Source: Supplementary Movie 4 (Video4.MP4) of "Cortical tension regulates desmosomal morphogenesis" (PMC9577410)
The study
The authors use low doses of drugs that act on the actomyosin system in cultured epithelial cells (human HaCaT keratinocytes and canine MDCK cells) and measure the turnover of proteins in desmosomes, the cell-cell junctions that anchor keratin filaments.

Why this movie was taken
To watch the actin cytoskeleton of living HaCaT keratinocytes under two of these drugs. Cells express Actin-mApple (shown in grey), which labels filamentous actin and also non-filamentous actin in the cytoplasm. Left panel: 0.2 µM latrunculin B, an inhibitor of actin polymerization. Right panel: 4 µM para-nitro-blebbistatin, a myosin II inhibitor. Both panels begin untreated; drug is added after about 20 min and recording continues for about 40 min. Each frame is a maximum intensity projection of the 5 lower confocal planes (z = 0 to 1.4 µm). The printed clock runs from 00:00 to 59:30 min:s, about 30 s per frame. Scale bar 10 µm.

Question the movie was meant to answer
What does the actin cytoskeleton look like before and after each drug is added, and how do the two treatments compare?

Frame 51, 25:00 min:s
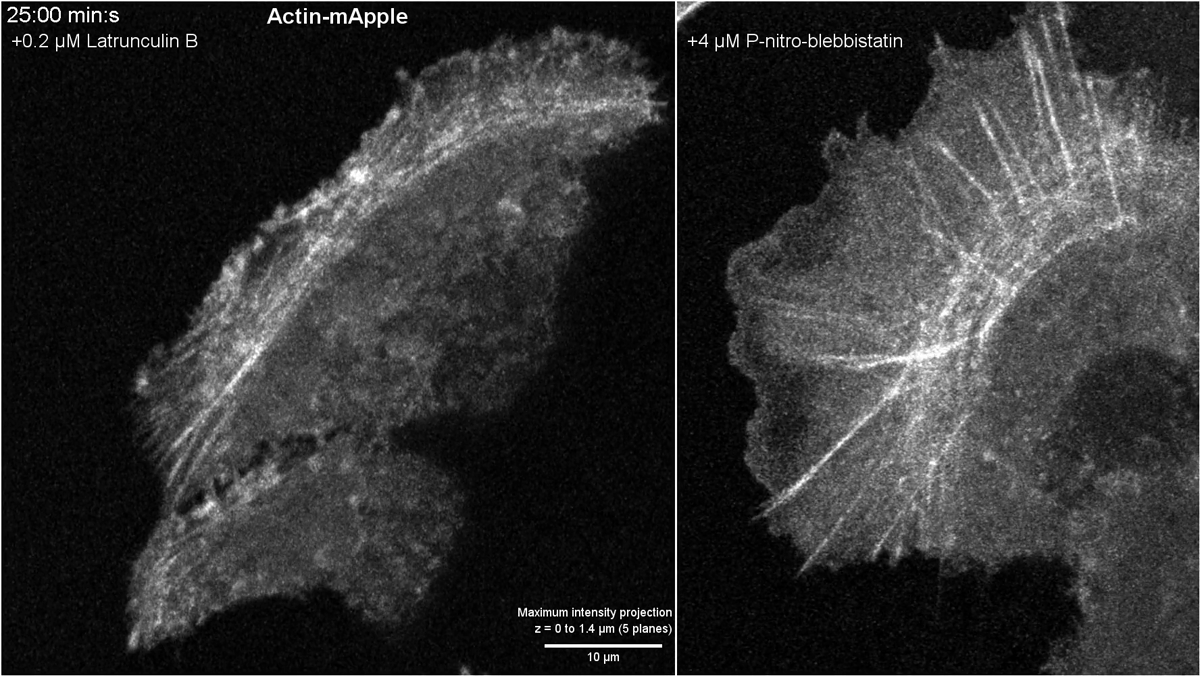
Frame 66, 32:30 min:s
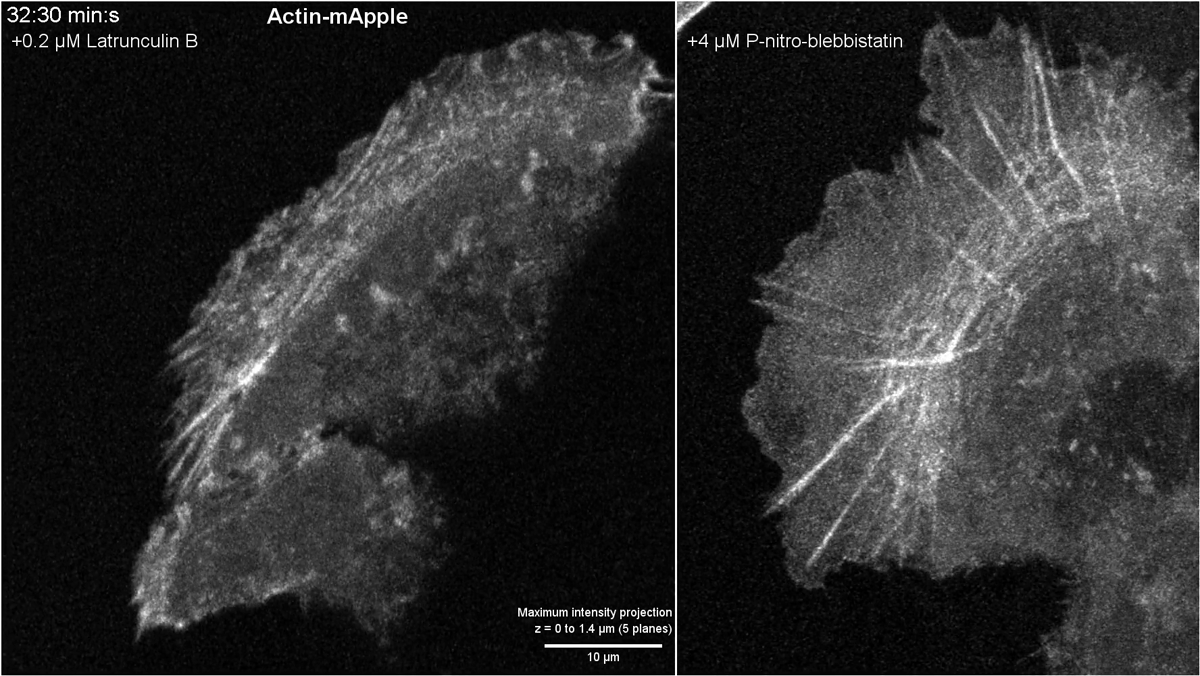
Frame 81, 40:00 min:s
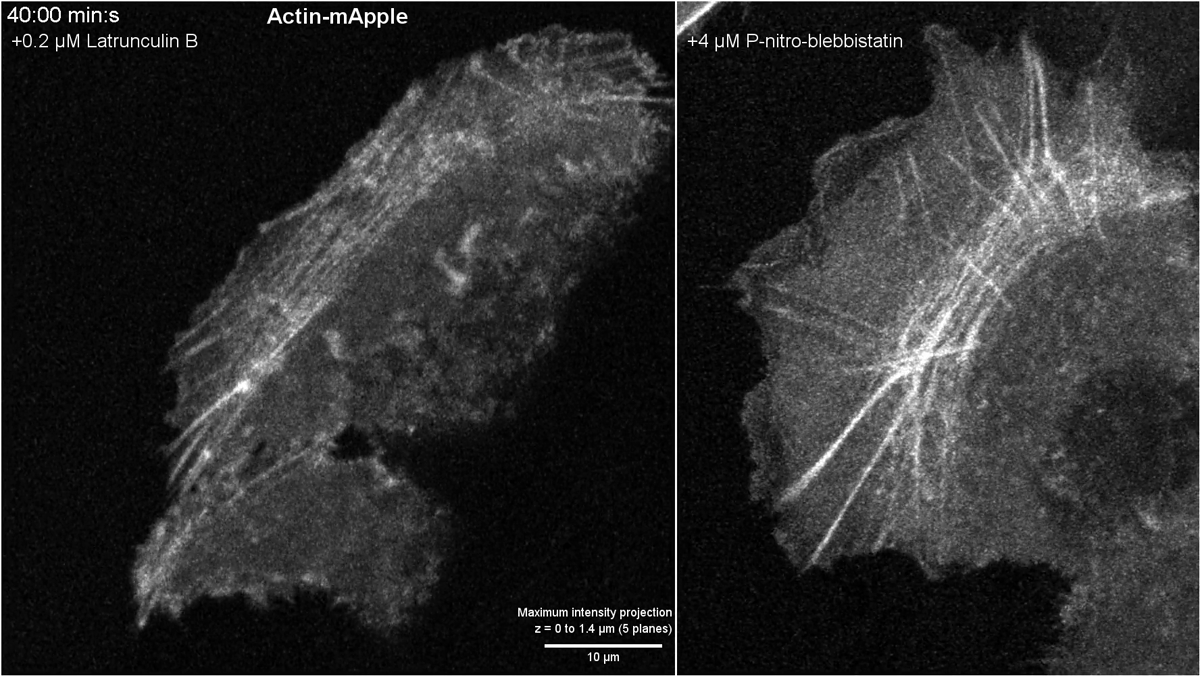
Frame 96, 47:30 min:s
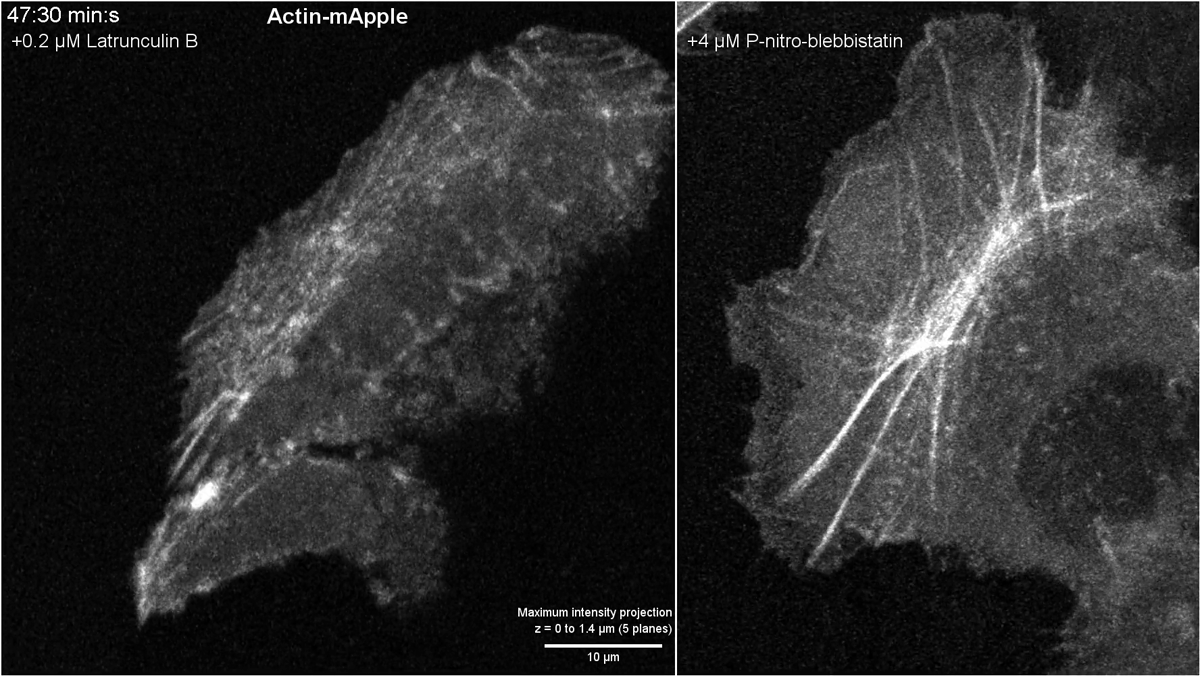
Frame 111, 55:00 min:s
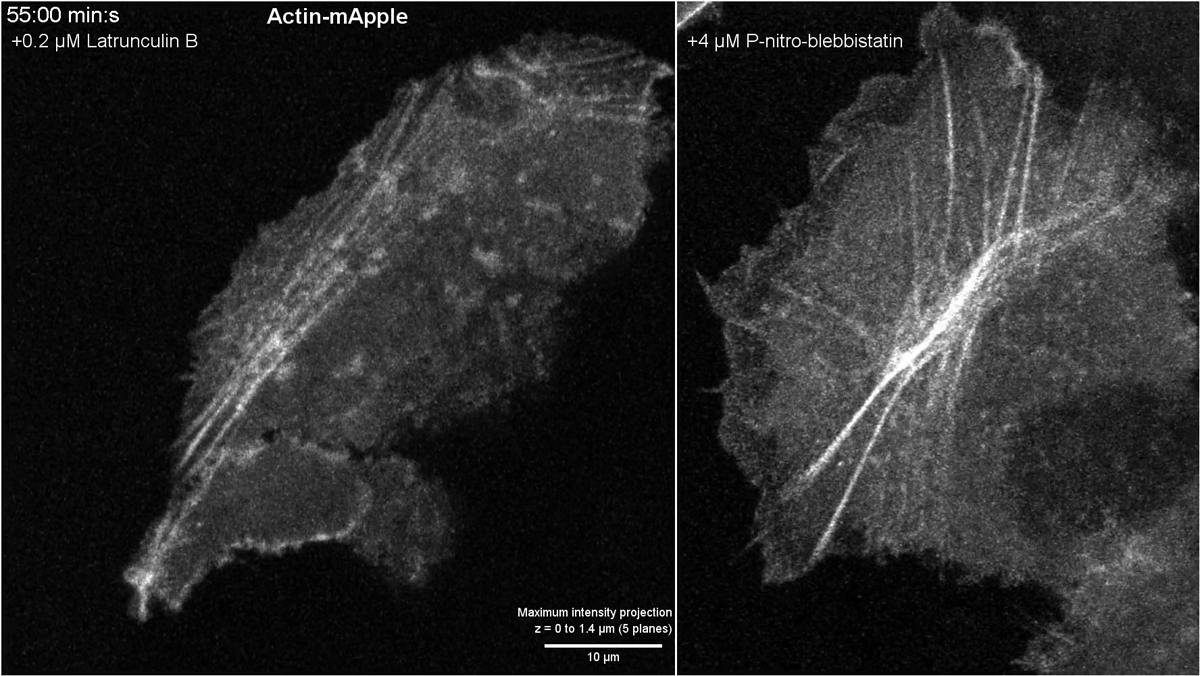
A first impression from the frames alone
Short-lived bright actin foci recur on the same part of the arc under latrunculin. Seen: the bright edge bundle present at 20:30 fades and a compact focus sits on it at 23:30-25:30, gone by 27:00. A second focus appears nearby at 42:30 and shifts along the arc by 45:30. A star-shaped focus follows at 52:30 and has largely dispersed by 55:00. No equally bright compact focus is seen there in the sampled pre-drug frames. The notes describe the second and third separately but not their recurrence. Known: in other systems, weakened or poorly crosslinked actomyosin networks can collapse locally into contractile foci or asters. Inference: limited monomer supply may leave a weak zone in the arc that breaks, contracts into a focus, then disassembles and is rebuilt, giving repeated breakage and repair. Three events cannot establish a period. Dorsal ruffles or membrane folds are alternatives.

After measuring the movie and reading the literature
Weakened actin arc slides in sudden bursts
In one skin cell given a low dose of an actin-blocking drug, parts of the actin bundle along its edge slid suddenly along their own length in eight bursts, in both directions, and one of three short-lived bright actin clumps was carried along by such a slide.

What is missing comes first: one latrunculin cell, no vehicle movie, no myosin or zyxin marker. Cause and mechanism are untested.

A keratinocyte at a free edge carries a thick actin arc. The first reader saw three short-lived bright foci on one stretch after latrunculin and proposed a weak zone that breaks, contracts and is rebuilt.

All three foci are real. The first forms as the upper edge bundle splays and condenses within minutes of drug, and stays in place. The second moves 6.7 um along the arc in three minutes, reverses and disperses. The third is dim and part of a line across the arc. They arise within about 2.5 um of each other, but other foci appear elsewhere. Their absence before drug cannot be claimed: the arc is near saturation and only 4 of 100 synthetic foci were recovered.

Movement of the arc itself is a better test. Sliding faster than 1 um/min fills 0.1% of windows before drug, then 5.7% and 9.9%. The tracker found artificial full-width slides in 4 of 4 pre-drug pairs. I examined eight bursts, five toward one end and three toward the other, with both arc ends nearly still. In four of eight, outer and inner parts moved together; in the other four only the inner part did, and I did not test whether such partial slides would be found before drug. The second focus moves with the arc at both depths, so it is probably carried by it.

Density at the point being left falls in seven of eight bursts, clearly in five. It does not reliably rise where flow converges (three of eight), and the overall link is weak (-0.11). Only two of eight bursts show a bright focus or band, and the first focus dissolved before the arc gave way there. So local yield and recoil gains support; a contracted focus at each failure does not. Waves of contraction in an unbroken arc remain possible.

The blebbistatin-treated cell never exceeds 1.7 um/min after drug, but slower sliding occurs there untreated as well, so it is a weak comparison.

The source paper says only that latrunculin partly disrupts the network; Figure 7A shows actin clumps in fixed cells. The nearest paper I opened, PMC3749209, describes thinning, elongation and repair of single stress fibres. What is left as new is such behaviour in bursts along one keratinocyte arc under low latrunculin: a new case of a known kind.

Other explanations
1. Contraction waves in an unbroken arc (local myosin activation): about 20%. For: long smooth slides, weak thinning in 3 of 8 bursts, quick refill. Against: clear thinning in 5 of 8, abrupt direction changes. Not separable without a myosin marker.
2. Dorsal ruffles, folds or layers at another height sliding over the arc: about 10% for focus 2, 30% for the inner spot of event 3. For: maximum projection hides height, ruffle-like curls lie elsewhere in this cell, 4 of 8 bursts move only at inner depth. Against: focus 2 moves with arc texture at both depths, correlations 0.84-0.87 at the edge.
3. Ordinary behaviour, time in the dish or light damage: about 10%. For: no vehicle movie, foci before drug untestable, slower sliding in the untreated right cell. Against: artificial full-width slides were found in pre-drug frames in 4 of 4 pairs, real ones were not.
4. Stage drift, focus jump, noise: under 2% for the bursts: opposite directions in the same frame and still arc ends. Whole-panel phase correlation reports a y shift up to 27 px after drug, which I did not resolve and which the still arc ends contradict.

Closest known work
Nearest opened: PMC3749209. Stress fibres in fibroblasts spontaneously thin within a 2-5 um region, lengthen in under a minute and are restored with zyxin, paxillin and VASP; failed repair gives permanent retraction. Same: local thinning, fast axial elongation, refill, repetition. Left as new: its occurrence in bursts along a keratinocyte arc under low latrunculin, with alternating direction and one carried focus, in one cell.
PMC9618044 (opened): without turnover, actomyosin rings aggregate and fracture. Differs: yeast ring ghosts, myosin turnover.
PMC7924876 (opened): same group, HaCaT plus latrunculin; passages read do not describe moving foci or arc sliding.
Abstract only: PMC6171965 (modelled actin asters), PMC11118565 (reconstituted zyxin repair).
Could not be opened: PMC2954498, PMC4267361, possibly closer.

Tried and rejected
Roundness detector: swamped by noise and ruffles. Core/ring focus score as before/after test: injected foci recovered 4 of 100. Material conservation over all windows: only weak. Condensation at convergence points: not supported, 3 of 8 up. Each focus equals a break: rejected. Period of foci: not attempted, three events. Desmosome movies as controls: no actin. Pre-drug half-width artificial slides and artificial slides in the right panel: not run.

